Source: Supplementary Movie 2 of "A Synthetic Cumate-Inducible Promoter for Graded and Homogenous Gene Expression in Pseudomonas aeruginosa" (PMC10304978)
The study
The authors build a synthetic promoter, PQJ, meant to be controlled by the small molecule cumate through the repressor CymR, and test it in P. aeruginosa by flow cytometry and live-cell microscopy.

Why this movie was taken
It tests the promoter in strain PA14 (UJP209), a relative of the PAO1 strain used for most of the work. Cells carry plasmid pQFT-mNG, with the green fluorescent protein mNeonGreen under PQJ and a tetracycline-resistance gene. Growing cells were spotted at time zero on LB-Lennox 1% agarose pads containing oxytetracycline, with or without 600 µM cumate, at 37°C. Blue is most likely phase contrast and yellow mNeonGreen, as in the paper's matching figure for PAO1. Images every 5 min; the printed clock goes from 00:00 to 04:05 (h:min). Scale bar 5 µm. The legend names both pad conditions; the two frames seen show one field each with no condition label, so the conditions may follow one another and the clock may restart.

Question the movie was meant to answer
How do reporter signal and growth behave over time in individual PA14 cells and their descendants on these pads?

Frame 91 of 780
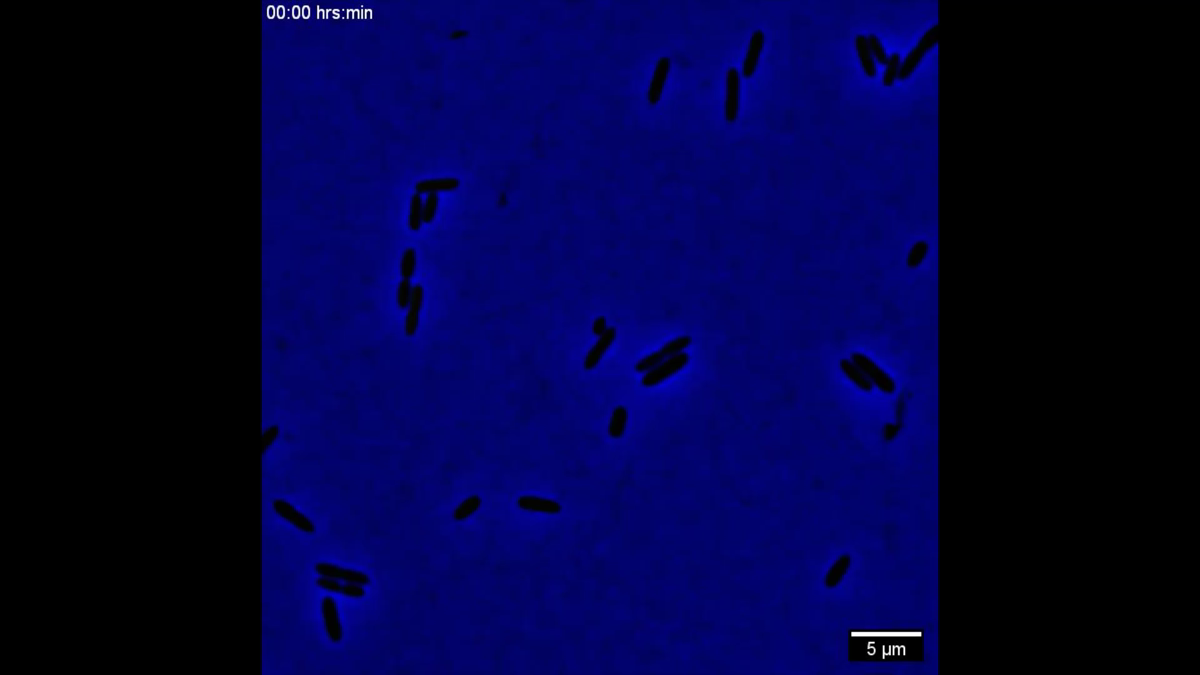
These are PA14 rods at the start of growth on the no-cumate pad, as the movie's title card states, each meant to carry a plasmid on which the PQJ promoter drives mNeonGreen. In cumate systems generally, CymR binds operator DNA at the promoter and blocks transcription; cumate enters the cell, binds CymR and makes it release the DNA, so RNA polymerase can proceed. Oxytetracycline, a ribosome inhibitor, selects for cells that keep the plasmid's resistance gene. The movie asks how tightly PQJ stays off, how quickly and evenly it turns on, and whether expression burdens growth. Brightness will reflect synthesis balanced against dilution by growth, because mNeonGreen is generally stable.

At 00:00 the cells are scattered singly or in small groups, with no mNeonGreen signal visible, so little or no mature reporter has accumulated, as expected if CymR holds PQJ off. One frame cannot show how complete that repression is, because a slow leak would need time to build up. Most rods are about 2 to 4 µm long, and a few are pinched near the middle or lie end to end, as expected of an unsynchronised population with some cells dividing or recently divided. Growth itself cannot be judged from one frame, nor can plasmid loss be excluded in any particular dark cell.

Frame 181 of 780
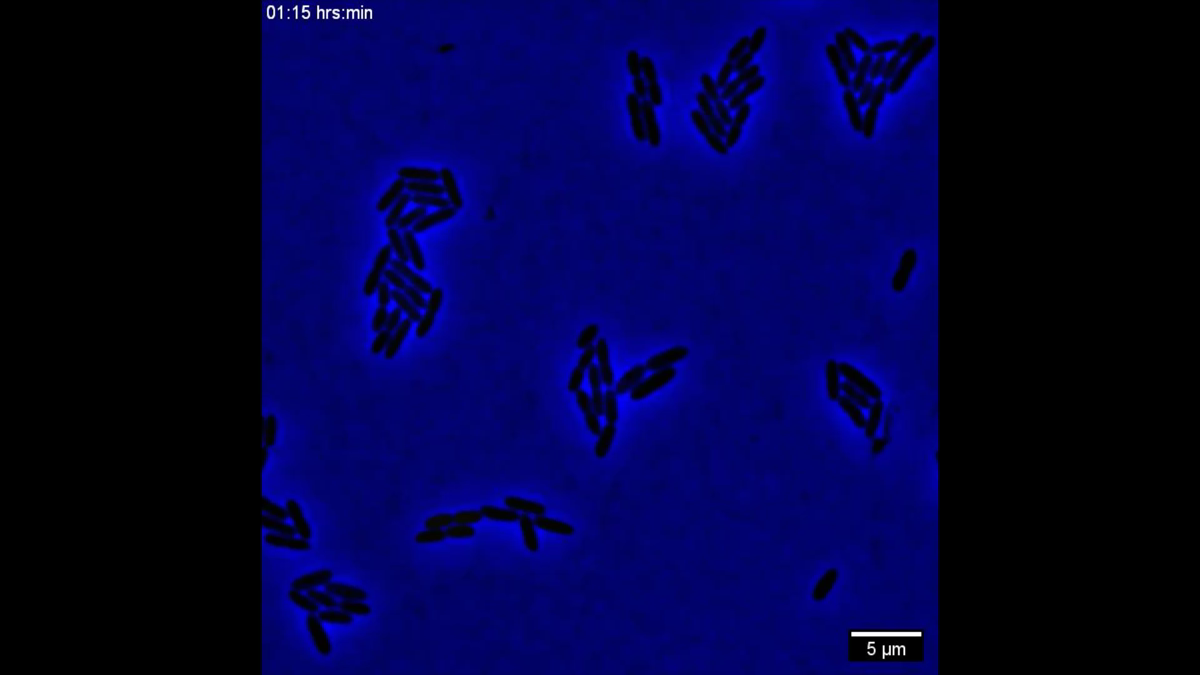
Most PA14 cells are growing and dividing quickly without cumate, while PQJ yields almost no mNeonGreen. One isolated rod divides by about 00:25 to 00:30 and its daughters by about 00:50 to 01:00, and once growth is under way the fast lineages double in area about every 35 to 38 minutes. Sustained growth on oxytetracycline suggests that these lineages keep the resistance gene and plasmid, although a generation or two could run on inherited resistance protein.

Seventy-five minutes is ample for mNeonGreen to be made and mature, so the darkness fits CymR holding the promoter off. Repression is not quite complete everywhere: the shorter of the two founders that form the lower microcolony gives rise to cells with a very faint signal, building from about 00:30 and seen only with raised contrast, while the neighbouring founder's descendants lack it. This is probably a small leak passed down one lineage.

Growth is uneven: of two solitary rods, one gains about 60% in area without dividing and the other does not grow measurably. They may be damaged, lagging or poorly resistant. In the dividing lineages, daughters slide alongside one another, probably pushed by elongation against neighbours and adhesion to the pad.

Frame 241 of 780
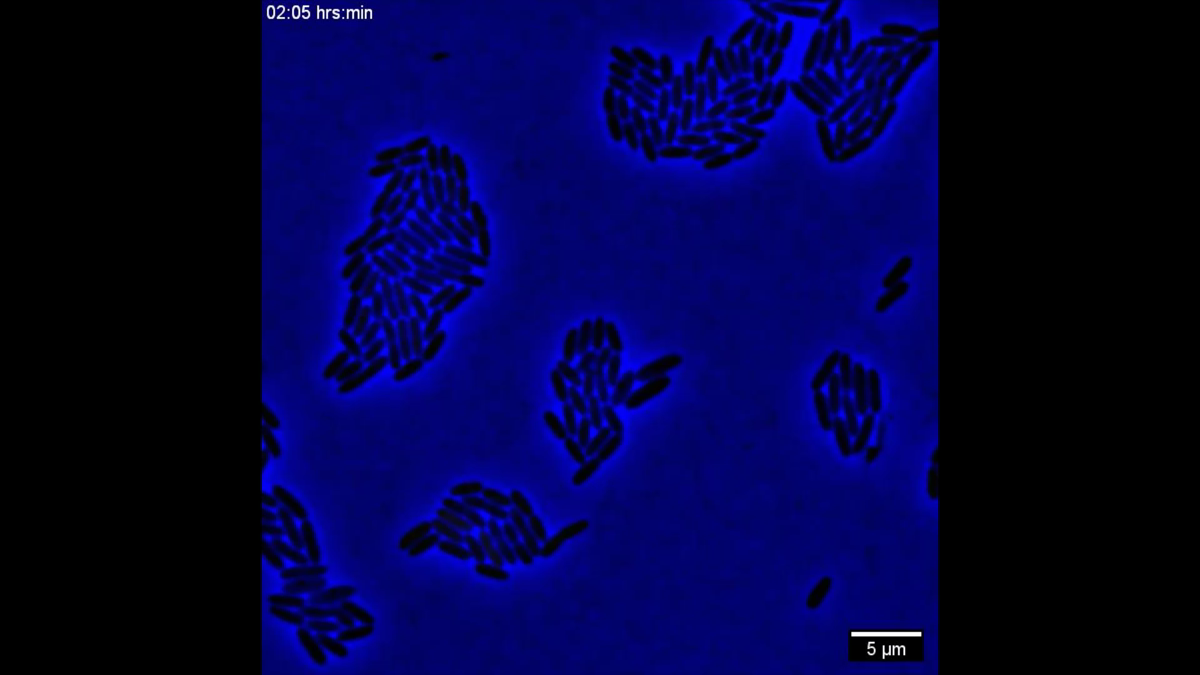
The PA14 lineages keep proliferating with PQJ almost silent: at 02:05 no cell is visibly fluorescent at normal contrast. After two hours and several generations without cumate, this strengthens the case for CymR repression. The exception is a single file of faintly fluorescent cells in the lower microcolony, which has persisted through divisions beside dark siblings. A leak confined to one line of descent suggests an inherited difference, perhaps in plasmid or CymR number, rather than a general slow induction. The paler interior of the largest microcolony is probably phase-contrast shading in packed cells, not reporter.

Growth differs among lineages. The largest microcolony grows about 2.5-fold in area in 50 minutes, a doubling time near 37 minutes, and the lower one slightly faster, while the central one roughly doubles. Two thick rods beside the central microcolony do not divide. The solitary rod that had been lengthening splits around 01:45 and its daughters slide side by side, so it was slow rather than arrested; the other still does not grow. Uneven oxytetracycline resistance or recovery from lag could explain this.

As rods elongate and push, loose chains fold into compact patches of locally aligned cells, and two neighbouring microcolonies merge.

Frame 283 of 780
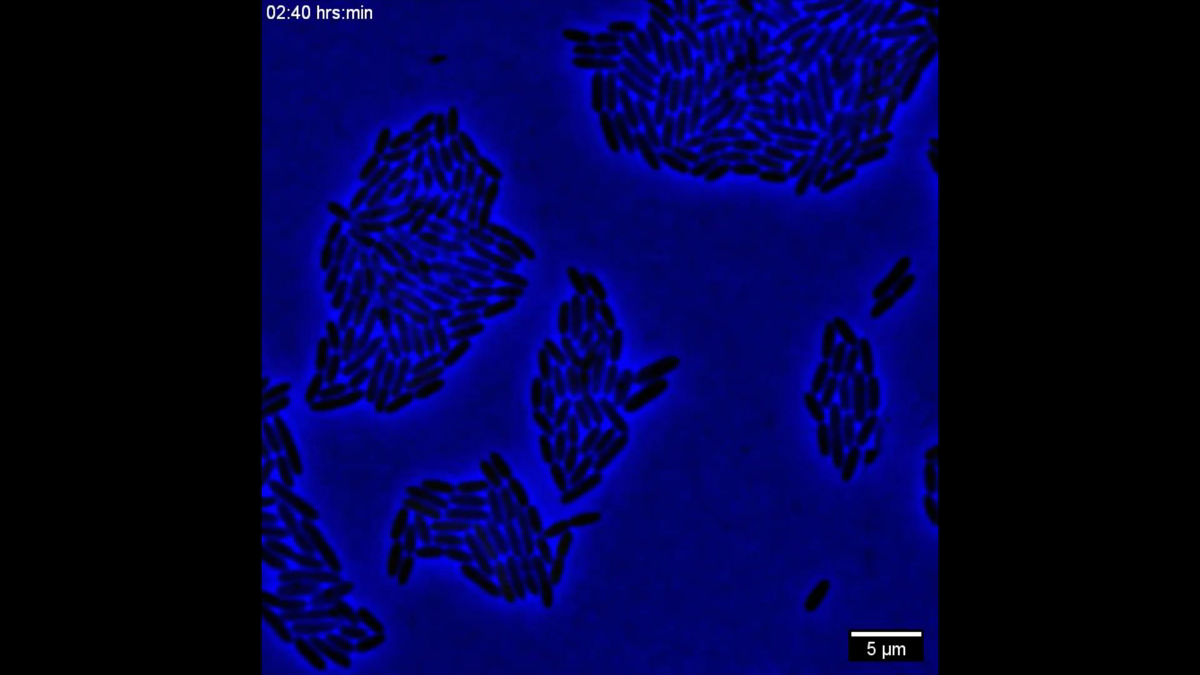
The PA14 lineages are still multiplying with PQJ almost silent: no rod is visibly fluorescent at 02:40, which again fits CymR repression without cumate, apart from the faint leak that persists in one line of cells in the lower microcolony.

Growth is now crowding the cells. The largest microcolony expands about 1.7-fold in area in 35 minutes, and its doubling time lengthens from about 37 to about 45 minutes. The two neighbouring microcolonies fuse into one continuous sheet, its rods filling the gap between them as they elongate. From about 02:35, darker cells appear within this sheet and near one edge of the largest microcolony, where rods had rotated inward. They are probably climbing over neighbours as pressure builds, the first step toward a second layer; phase contrast alone cannot prove it. In E. coli microcolonies beneath agarose, area growth slows when a second layer forms although total growth continues (PMC4208374), so slower spreading here need not mean slower cell growth.

The two thick rods and the lone rod still do not divide, while the slow pair slides further side by side without dividing again. Their persistent lag beside thriving lineages points to differences between cells, such as damage or weaker resistance, rather than general nutrient shortage.

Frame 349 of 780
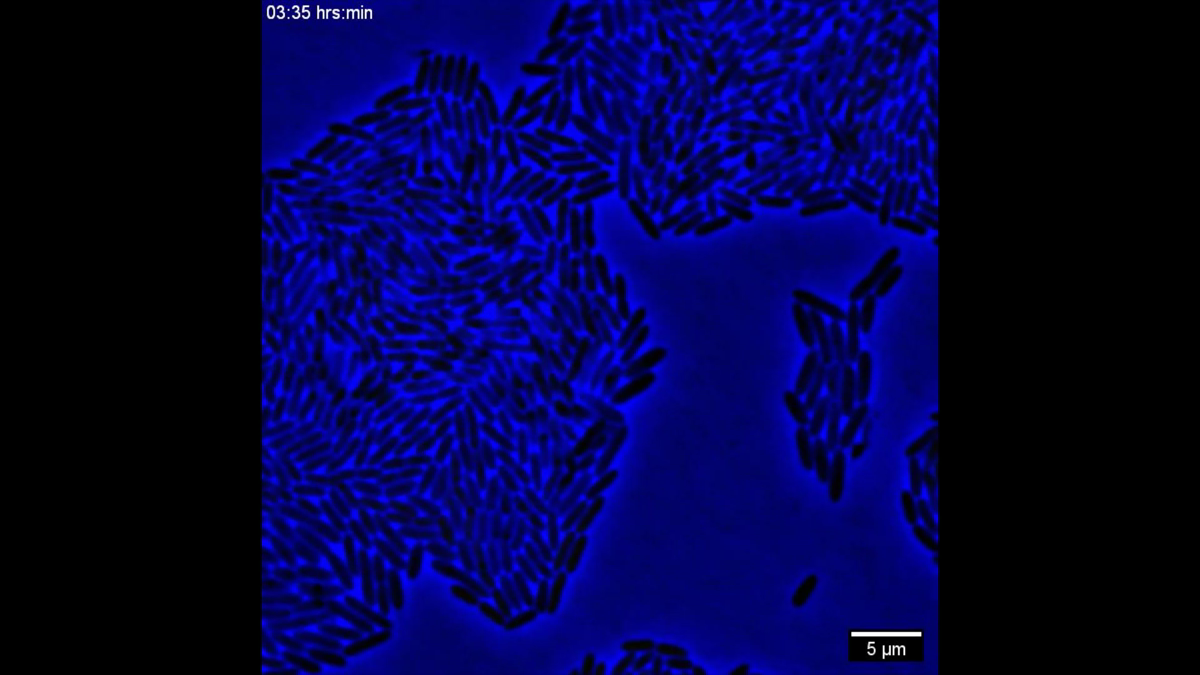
The PA14 lineages have stopped growing as separate microcolonies and are joining into one crowded sheet, still without visible mNeonGreen at 03:35 except the very faint streak left by the leaky lineage. The small lower microcolony meets the central one at about 02:45, and the large left one joins them by 02:55. Together with a neighbour they enclose a bare patch of pad that closes between 03:05 and 03:25, and the sheet then meets the top colony by 03:35. Fronts advance with their rods still packed side by side, so elongation and division probably drive the spread rather than active motility.

Inside the sheet, rod outlines overlap and blur, and darker cells sit across paler ones, strengthening the case for a second layer. Crowded cells show no clear gain in reporter beyond a faint haze that stacking could add, so crowding does not obviously relieve CymR repression.

The small right-hand microcolony lengthens and grows by only about half, much less than the sheet, and reaches the slow pair despite free space around it. Crowding therefore cannot explain its slowness; weaker resistance or inherited damage might. The lone rod and two thick rods remain undivided.

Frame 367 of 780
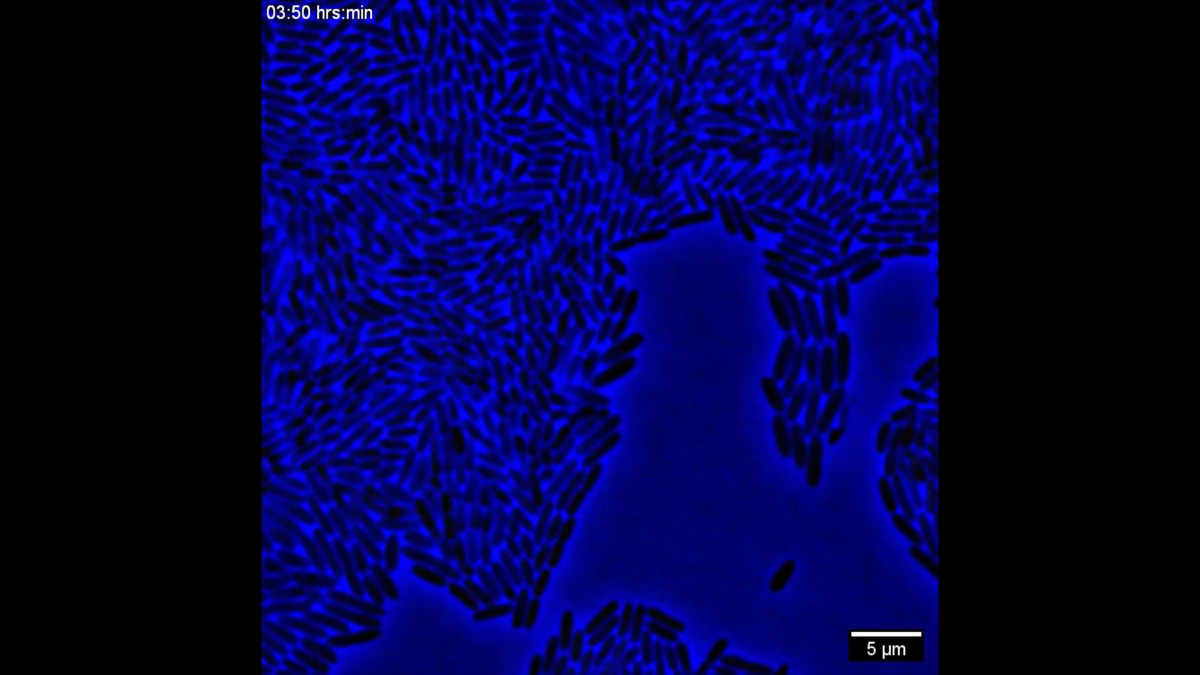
The PA14 sheet is still filling the free pad with PQJ nearly silent: no mNeonGreen is visible at normal contrast at 03:50, even in the densest regions. CymR repression without cumate still fits best, with the faint inherited leak remaining the exception.

The growing cells push the sheet over the bare corner at its upper left by 03:50, and the top colony reaches the slow right-hand group by about 03:45. Rods at the junction rotate and pack together, as expected when elongating cells press on neighbours. The longer rod of the slow pair appears to divide by 03:40, so this lineage is delayed rather than arrested.

Expansion is uneven once whole-field drift is discounted. The edge beside the two thick rods hardly advances, and the lone rod stays undivided. Poorly growing edge cells may contribute little push, while some growth behind them probably goes into overlapping layers, where outlines remain blurred.

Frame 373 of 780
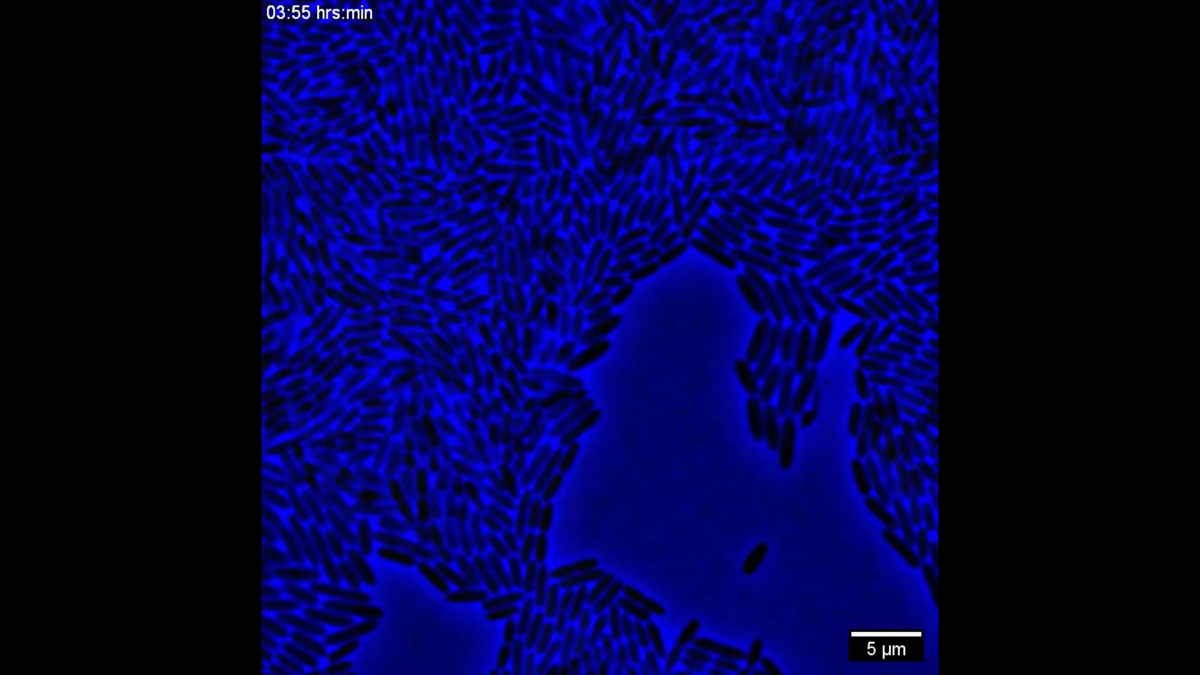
The PA14 population is closing up into one sheet, and PQJ remains nearly silent: no mNeonGreen is visible at normal contrast at 03:55, including where lineages have just met. The lower microcolony joins the central sheet, enclosing another bare patch of pad, and the top sheet fuses with the microcolony at the right edge.

Allowing for field drift, the top front advances about 3 to 5 µm, a cell length or more, in five minutes. That is only about a seventh of the 35- to 38-minute doubling time of the fast lineages, so the front cells' own elongation is probably not enough; small elongations of many cells behind them would add up to this push. Rods that lay along the front turn and slot into two aligned flanks meeting at a point, as expected under such pressure.

The front presses against the slow group, yet that group's far tip stays put. The two thick rods and the lone rod also barely move or lengthen, again arguing for cell-specific slow growth, since open pad lies beside them.

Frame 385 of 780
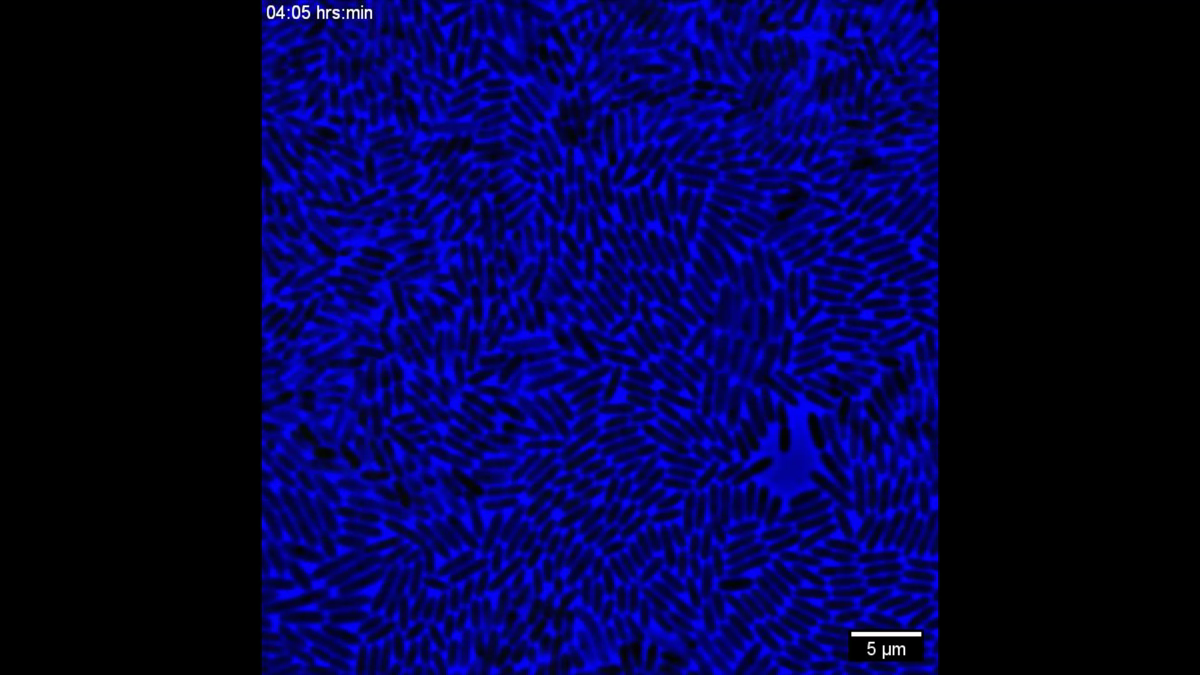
PQJ remains nearly silent at 04:05, the last time on this clock: no mNeonGreen is visible at normal contrast in any rod as the PA14 sheet fills nearly the whole field. Growth over many generations without cumate fits sustained CymR repression; the only trace is a faint haze and a few faint streaks, including descendants of the leaky lineage.

The small enclosed patch closes by 04:00 while the large one shrinks modestly; then, within the next five minutes, the large gap, some 20 µm across, collapses to about 5 µm. Cells along the left side of the sheet and at the upper right keep their places across this step, apart from the steady field drift of about 2 µm, so the gap closes by real movement rather than a change of field. A 35- to 38-minute doubling would add only about 10% biomass in that time, so local elongation cannot explain it. Pressure stored in the surrounding sheet may have been released, with stacked cells sliding into the gap; liquid flow or pili-driven twitching might help. The lone rod and thick rods can no longer be picked out among the cells that moved in.

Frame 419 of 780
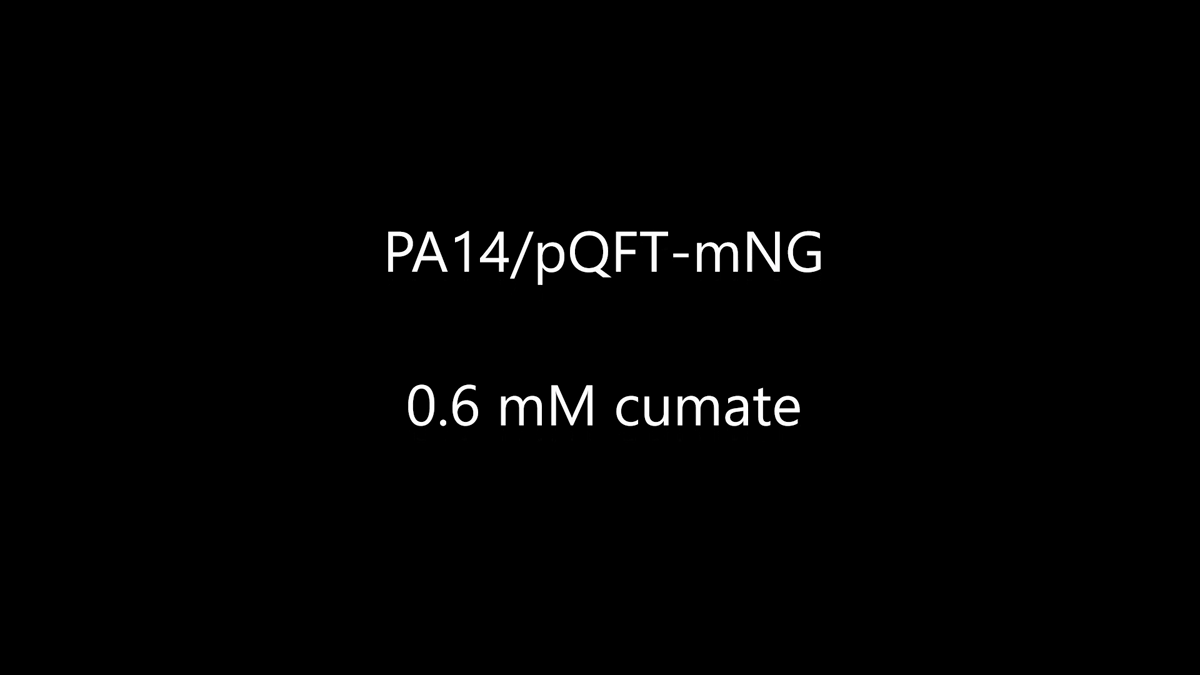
The movie now turns to PA14 carrying the same pQFT-mNG plasmid on a pad with 0.6 mM (600 µM) cumate. No cells are shown yet, so nothing can be said about their response. The first series, labelled as lacking cumate, is therefore its control.

That control could not by itself separate tight CymR repression from a reporter that works poorly; one faintly leaky lineage hints that mNeonGreen can be made, and the induced cells provide the full test. If cumate enters PA14 and releases CymR from PQJ, mNeonGreen should build up after a lag for transcription, translation and maturation. Its spread among sister cells will show how evenly PQJ opens, and doubling times against the control's 35 to 38 minutes in its fast lineages will hint at any burden from expression or from cumate itself.

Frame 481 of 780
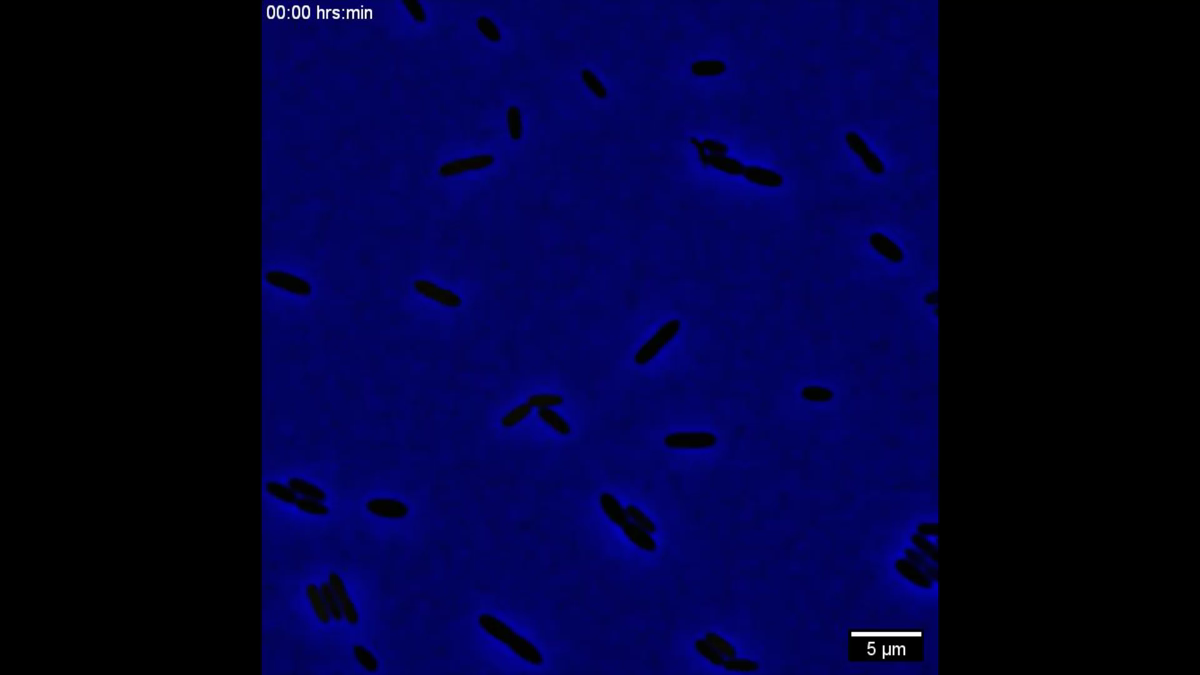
These PA14 cells are at the start of their time on the cumate pad, and PQJ has only just begun to yield mNeonGreen in some of them. At 00:00 all rods look dark at normal contrast, but with raised contrast four or five founder groups, including the central trio and the group at the lower left, are already faintly fluorescent, whereas the other founders are as dark as most control founders. Induction on the pad probably began a few minutes before the first image, since spotting and mounting take time; a small leak carried over from culture is the alternative. Either way, the signal is so weak that anything brighter will be mostly new synthesis. Darkness in the other founders does not yet rule out induction, since cumate must enter and release CymR, and then mNeonGreen must be transcribed, translated and matured.

The founders are again unsynchronised. Rods range from about 2 to 5.5 µm, from probable newborns to long cells near division, and some are constricted at the middle. Several lie in groups of three or four, perhaps recent siblings. Sisters share cytoplasm and plasmids, so if they brighten alike but unrelated founders differ, inherited state would be a likely source of variation. Growth cannot yet be judged.

